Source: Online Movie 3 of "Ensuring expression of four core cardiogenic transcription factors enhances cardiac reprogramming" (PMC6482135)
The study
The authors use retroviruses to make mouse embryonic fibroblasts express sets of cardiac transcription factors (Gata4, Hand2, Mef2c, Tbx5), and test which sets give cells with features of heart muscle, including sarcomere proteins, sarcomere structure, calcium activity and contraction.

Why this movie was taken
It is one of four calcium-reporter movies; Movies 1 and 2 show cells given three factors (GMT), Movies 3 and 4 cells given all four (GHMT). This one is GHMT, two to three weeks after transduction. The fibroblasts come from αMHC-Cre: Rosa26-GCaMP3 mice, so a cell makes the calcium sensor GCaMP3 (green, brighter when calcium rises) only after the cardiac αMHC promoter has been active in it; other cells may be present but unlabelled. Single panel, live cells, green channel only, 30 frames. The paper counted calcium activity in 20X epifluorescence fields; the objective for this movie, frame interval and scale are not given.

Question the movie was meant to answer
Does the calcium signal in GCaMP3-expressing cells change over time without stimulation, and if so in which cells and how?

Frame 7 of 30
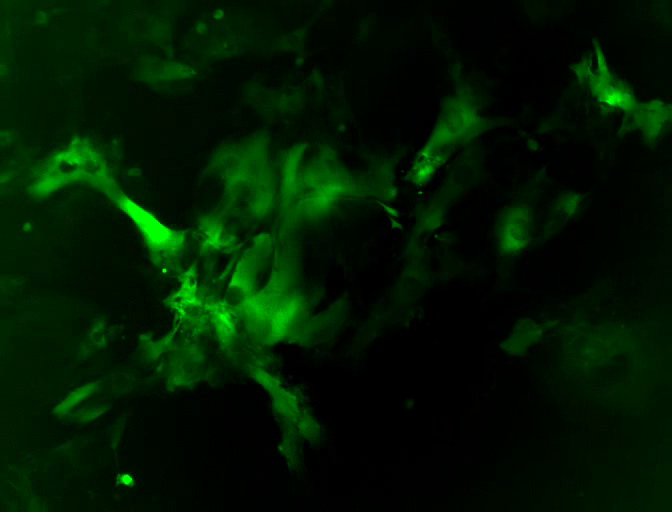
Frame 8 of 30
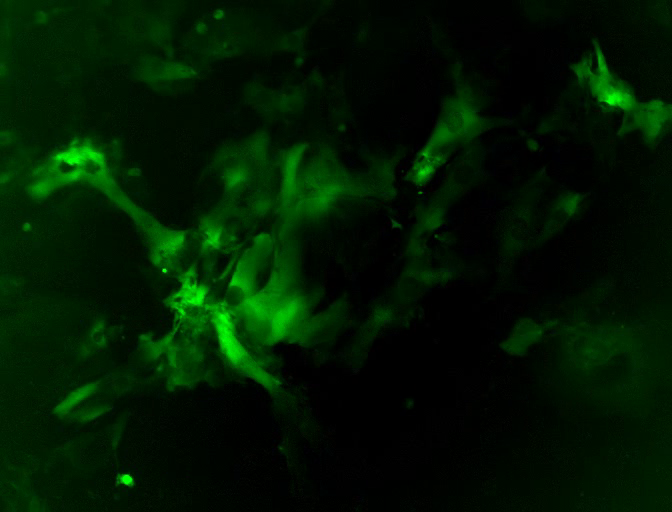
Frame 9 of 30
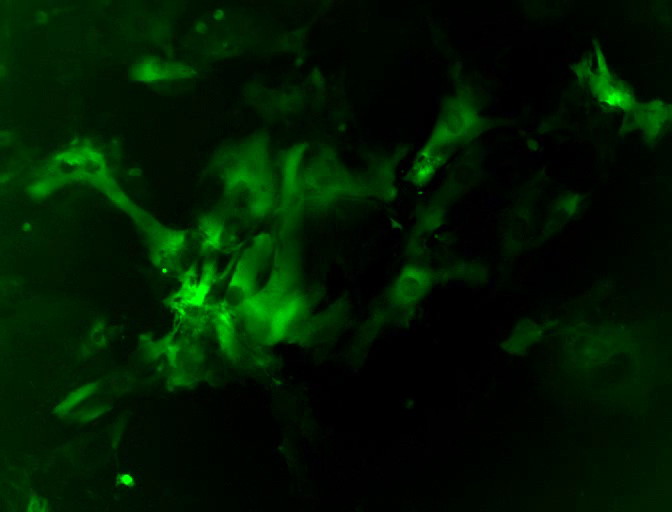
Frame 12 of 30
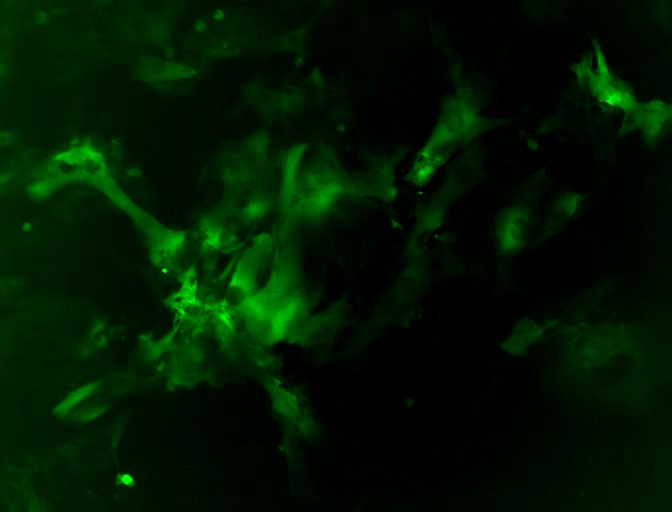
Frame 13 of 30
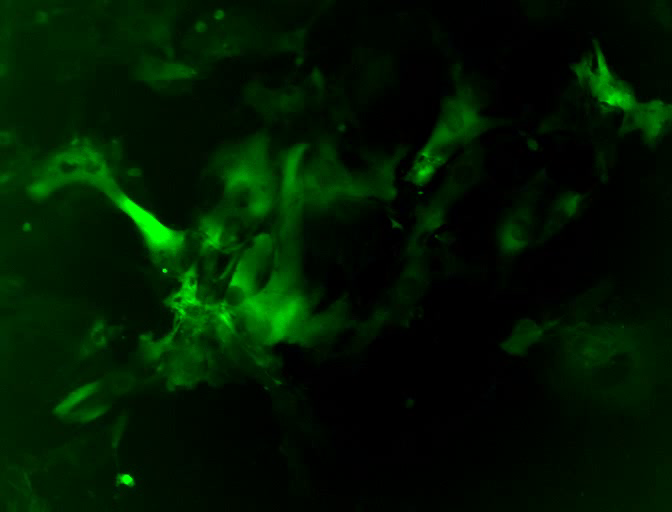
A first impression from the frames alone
The inner end lights before the middle, so two fronts seem to converge. Seen: in frames 16 and 26 the outer body and the end nearest the cluster are both bright while the stretch between is low, and in 17 and 27 the middle has filled. Frame 7 shows a weaker version before the fill in 8. Inference: one wave running inward cannot skip the middle, so there is probably a second initiation site at the cluster end. It could be set off by a fast signal such as depolarisation, or by a neighbour. A thick or overlapping inner part that shows weak calcium more readily is an alternative. The same gap recurs in all three full pulses.

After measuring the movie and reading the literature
Calcium lights both ends before the middle
In one strand of reprogrammed heart-like tissue in one movie, made of one cell or of two joined end to end, all three calcium pulses that crossed it lit the outer part and the far inner end first and left a short stretch between them dark until the next frame.

What this movie cannot decide comes first: whether the strand is one cell or two, and what sets off its inner end. That needs dye filling, a membrane marker or voltage recording. The count is three pulses in one strand.

Below the central cluster lies a strand about 200 px long, crossed by calcium pulses that start at its free tip. In all three that cross it, frames 7, 16 and 26 show the outer part and the cluster end lit with a dark stretch between, and frames 8, 17 and 27 show it filled. The trough is 10-12 units between peaks of 47-110 and 88-94, against quiet-frame noise of 2.3, and does not depend on the exact path. Its inner half is among the brightest parts of the strand one frame later, so it is neither unlabelled nor nuclear. Frame 7 is the weakest case, with a graded inner signal.

A single wave running inward would have had to skip the stretch three times, so the first reader's second initiation is right in that sense. 'Two fronts converge' is only partly shown. The inner domain spreads outward in each pulse, but the outer front is caught moving near the gap in one pulse only, from 100 to 85 px between frames 25 and 26.

The meeting place hardly moves (70, 70, 74 px), and the lit strand drops steeply in brightness at 70-72 px each time. Three incomplete waves die 30-50 px short of it. This points to a fixed structural transition, such as an end-to-end junction of two cells. Other measurements speak against a clean junction: neighbouring positions stay correlated across 72 px (r = 0.90), with only a mild dip at 78-90 px; the strand is widest there, not pinched; no border is visible; and overlying cells confound the baseline. I put two cells at about 45% and one cell at about 40%.

All three inner firings fall in frames when the outer strand is lit, which only 1 of 30 circular shifts reproduces. With three events this suggests coupling and does not show it. The inner end stays silent during the incomplete waves, apart from a weak signal in frame 22. Different patches near the cluster light around each firing, so a neighbour remains possible.

The pattern was not found in three other calcium movies; one automatic hit was false. Nothing can be said about the factor sets. The paper only counts flashing cells. Synchronised waves in neighbouring myocytes and annihilating waves in a model are known. The event is real, of a known kind and of moderate interest.

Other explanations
(a) One continuous inward wave: would have to skip s 60-80 in 3 of 3 pulses; under 5%, unless the path runs out of view under the cluster. (b) One cell, two sites joined by a fast signal: for, same-frame firing in 3 of 3 (inner-end trace vs mid r = 0.83, best of 30 circular shifts; 3 of 3 inner onsets fall in frames with the mid lit, or with the outer part lit, at 1 of 30 shifts only), smooth ribbon, mild correlation dip; against, the inner end does not fire with the three incomplete waves, as a fast cell-wide signal might be expected to make it do; the fast signal itself is untested. About 25% with the fast signal, 40% for one cell in any form. (c) A neighbour lights the inner end: a different patch each time, (195,320) in f16, (213,262) in f26-27 with a weak start in f25, (197,295) mainly in f8-9 after the inner end; no consistent trigger in 3 pulses, not excluded. (d) Thick inner part showing weak calcium sooner: s 60-70 responds most strongly yet is at 0.07-0.23 of its peak while the inner end is at 0.85-1.0; against, but in f7 the inner signal is graded, so this is less firm there. Under 5%. (e) Frame blending, readout or compression: under 3%. (f) Chance timing of two independent oscillators: about 10-15%; body trace alone (s 120-150) ranked 3 of 30, tip 12 of 30 at zero lag.

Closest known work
Nearest opened: PMC6062622 (passages): spontaneous calcium waves in neighbouring rat myocytes become synchronised in trabeculae; same idea of coupled release between cells; differs in adult tissue, drugs, and no fixed meeting place. PMC3429053 (passages): computed atrial myocyte in which meeting calcium waves annihilate; a model. PMC3656860: model with several wave nucleation sites per myocyte. Same assay: PMC6800441 (alphaMHC-Cre: Rosa26-GCaMP3 iCMs), PMC3935923 (TnT-GCaMP5 iCMs), PMC4579788 (GHMT iCM action potentials and transients): passages read give counts or transients, no subcellular fronts. PMC4874460: wave origins in adult myocytes. PMC5852542, PMC7758443, PMC8706945 opened, no match for collision terms. Multi-site waves that collide in real myocytes are recalled, not opened. Left as new: the same meeting zone in three successive full pulses in one strand of GHMT-reprogrammed cells.

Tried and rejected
Correlation maps at lag -1, 0, +1 for a neighbour that consistently leads: none found. Sharp-border test by neighbouring-position correlation: no sharp drop at s 72, mild dip at 78-90; this weakened the two-cell reading. Circular shift of inner vs body: rank 3 of 30, not significant; vs mid rank 1 of 30, but mid lies beside the gap, so this is not independent of the pulse crossing. Nucleus as the dark stretch: rejected, it lights strongly one frame later. Movie 4 hit: rejected by eye. No physical speeds: no scale or frame interval. Movies 5-8 not opened: titin-eGFP, no calcium signal.

